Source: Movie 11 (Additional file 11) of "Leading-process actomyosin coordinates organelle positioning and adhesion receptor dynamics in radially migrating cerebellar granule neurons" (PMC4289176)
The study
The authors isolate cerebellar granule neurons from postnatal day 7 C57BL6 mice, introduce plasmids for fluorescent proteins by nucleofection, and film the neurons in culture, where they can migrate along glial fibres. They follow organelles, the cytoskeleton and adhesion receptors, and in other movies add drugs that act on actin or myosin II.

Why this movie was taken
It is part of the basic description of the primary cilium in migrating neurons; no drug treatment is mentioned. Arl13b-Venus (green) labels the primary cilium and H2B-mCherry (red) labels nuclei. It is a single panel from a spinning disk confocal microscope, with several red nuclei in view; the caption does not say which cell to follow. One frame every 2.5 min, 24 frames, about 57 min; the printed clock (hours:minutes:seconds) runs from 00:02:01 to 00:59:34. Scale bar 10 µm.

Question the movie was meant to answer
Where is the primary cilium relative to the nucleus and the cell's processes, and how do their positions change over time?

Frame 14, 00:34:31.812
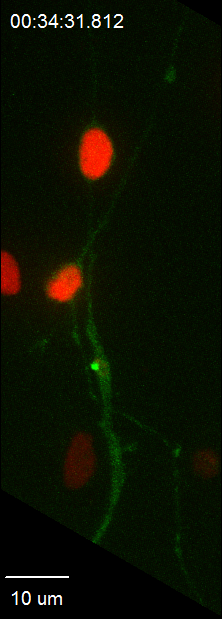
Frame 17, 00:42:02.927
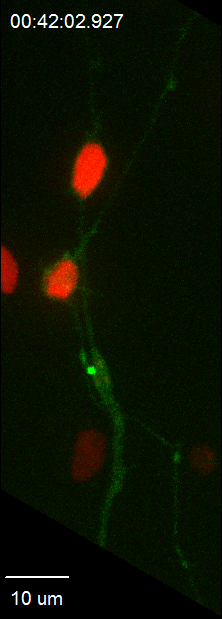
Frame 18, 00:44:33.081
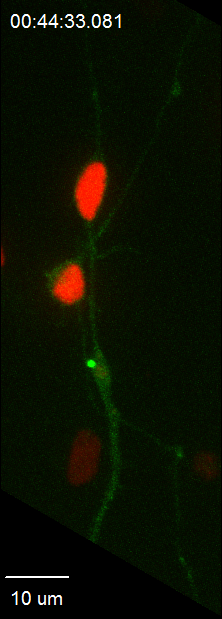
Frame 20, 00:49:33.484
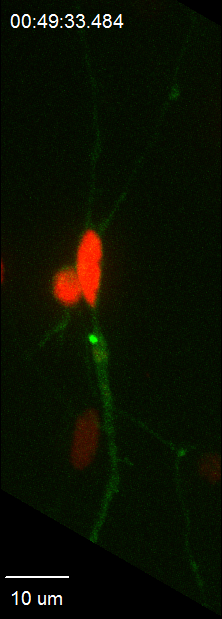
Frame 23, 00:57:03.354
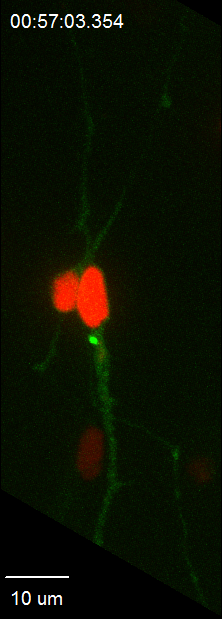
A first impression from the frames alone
The cilium turns back as the nuclear stroke starts, and its fastest backslip comes one frame before the fastest nuclear step. Seen: the cilium reaches its furthest point near frame 15, wavers, then slips back through frames 17-21 while the nucleus advances. The largest backward step (about 2.4 µm) is in 18 to 19; the largest nuclear step (about 7 µm) is in 19 to 20. The puncta and swelling retreat too. Inference: a simple mutual pull predicts backslip that scales with nuclear speed. An earlier peak could instead mean that front anchorage yields first, or that the whole swelling recoils before the nucleus is released from its rear resistance. The lag is only one frame in one cell.

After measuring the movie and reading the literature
Cilium slips back as the nucleus surges forward
In one migrating neuron (1 of 1 long stroke filmed with a cilium marker) the primary cilium slid back about 5-6 micrometres while the nucleus rushed toward it; whether it slipped fastest before the nucleus moved fastest cannot be told.

What could not be tested comes first. Which gives way first, the front anchorage or the nucleus, needs faster imaging, many strokes and adhesion or microtubule markers. This movie has one stroke in one cell at 2.5 min per frame.

A granule neuron migrates in two strokes: the centrosome, here carrying the cilium, advances into a swelling of the leading process, then the nucleus follows. The reader saw the cilium give ground as the nucleus surges, and its fastest slip one frame before the fastest nuclear step.

The slip is real in this stroke (1 of 1). The cilium retreats 6.2 µm between frames 15 and 21 while the nucleus advances 19 µm and draws into a spindle. Subtracting the motion of a nearby bead leaves about 5.4 µm. The swelling goes back too in the three usable steps; distal process measurements gave no answer.

The order is undecided. The reader's step sizes, 2.4 and 7.2 µm, are right. After bead correction the two largest back-steps are 2.08 and 1.60 µm, close to the 0.39 µm scatter of a smoothly moving cilium. Uncorrected, and with low noise, the lead would stand (chance 0.009). Anticorrelation is strongest at zero lag, but over eight intervals only.

Several measurements speak against a tight link between slip and surge. The cilium reversed by over 1 µm twice without one. In frames 1-3 and 22-24 both bodies moved forward together; in the latter the gap had already closed.

Other movies help little. Three cilium movies show no comparable long-gap stroke. In two of two Golgi movies the Golgi slips 1.0 and 1.6 µm in a surge. In Movie 1 raw slip is fastest with the nucleus, though landmarks disagree. In Movie 2 it slips as the soma front stretches, before the bulk follows, by eye, which would suit an early slip.

My reading, inferred, about 0.6: nucleus and front organelles are coupled and drawn together, the front giving way until the gap closes. Early yielding, independent retraction of the swelling and chance motility are not excluded.

Fig. 4A shows this cell, and its 44:33 and 49:33 stills include the retreat, but the passages I read do not mention it; Fig. 5 plots other cells. Figs 6, 7 and S1 were not opened. The nearest paper I opened, PMC4245908, reports leading-process microtubules converging with the soma like a cable and running backward in stalled GnRH neurons. What is left as new is one example with a cilium, without a proven lead.

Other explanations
1. Front anchorage yields first, so recoil precedes nuclear release (reader's inference). For: raw peak order, 15-16 slip (-0.75 µm), Movie 2 order. Against: lead within noise after bead correction, shared onset at 17-18, Movie 1 raw order. No adhesion marker. About 0.15.
2. The swelling/leading process retracts or relaxes independently of the nucleus. For: swelling retreats too; bead moves back 0.86 µm. Against: bead motion is far below 6.2 µm. Distal-process test gave no usable answer, so not excluded. About 0.15.
3. Ordinary back-and-forth cilium motility coinciding by chance. For: reversals of 1.4 and 1.1 µm early. Against: four backward steps in a row (5.7 µm raw). With one stroke, not excluded. About 0.08.
4. Drift or tracking artefact. Bead explains 0.86 of 6.2 µm; fixed image border. About 0.02 for the backslip, but a main reason to distrust the lag.
5. Cilium belongs to the neighbour neuron. Against: thin neck joins its swelling to the upper soma and the nucleus ends against it. Unlikely.

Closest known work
PMC4245908 (opened, passages), the nearest: in GnRH neurons leading-process microtubules converge with the soma, convergence correlates with excess soma-front speed (r = 0.27, 65 frames, 12 neurons), and microtubules run backward toward the nucleus in stalled cells; a 'cable' rather than 'brake' model. Same: front cytoskeleton drawn back to the soma. Differs: microtubules, other neuron, reversal in stalled cells. Left as new: only one example of cilium backslip during a nuclear surge in a granule neuron.
PMC4522564 (opened, passages): interneuron centrosome moves first, nucleus translocates toward it; no stroke-timed backslip in the passages.
PMC7490296 (opened, passages): review; dynein pulls nucleus to centrosome, myosin II contraction centre in the proximal leading process of granule cells.
PMC5331215 (opened, passages): drebrin and centrosome in granule neurons; no backslip in the passages.
Not opened: Umeshima 2007 (PMC2000450), Solecki 2009 (PMC2737100), both granule-neuron centrosome studies that may show backslip.

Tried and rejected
Whole-frame drift as cause (bead too small). Dim glial and right-edge nuclei as landmarks (move or change shape). Upper-right bead (slides along its neurite). Distal-process cross-correlation (inconsistent). Lag by peak picking (lost after bead correction, which itself rests on one bead that may move). In f20-24 touching nuclei were split by watershed; nuclear area rises from about 1270 to 1360-1510 px, so the 19-20 and later nuclear steps carry an unquantified error. Six literature searches by title/abstract found no report of cilium or centrosome backslip timed to the stroke; this is weak evidence of absence because the two most relevant granule-neuron papers were not opened.

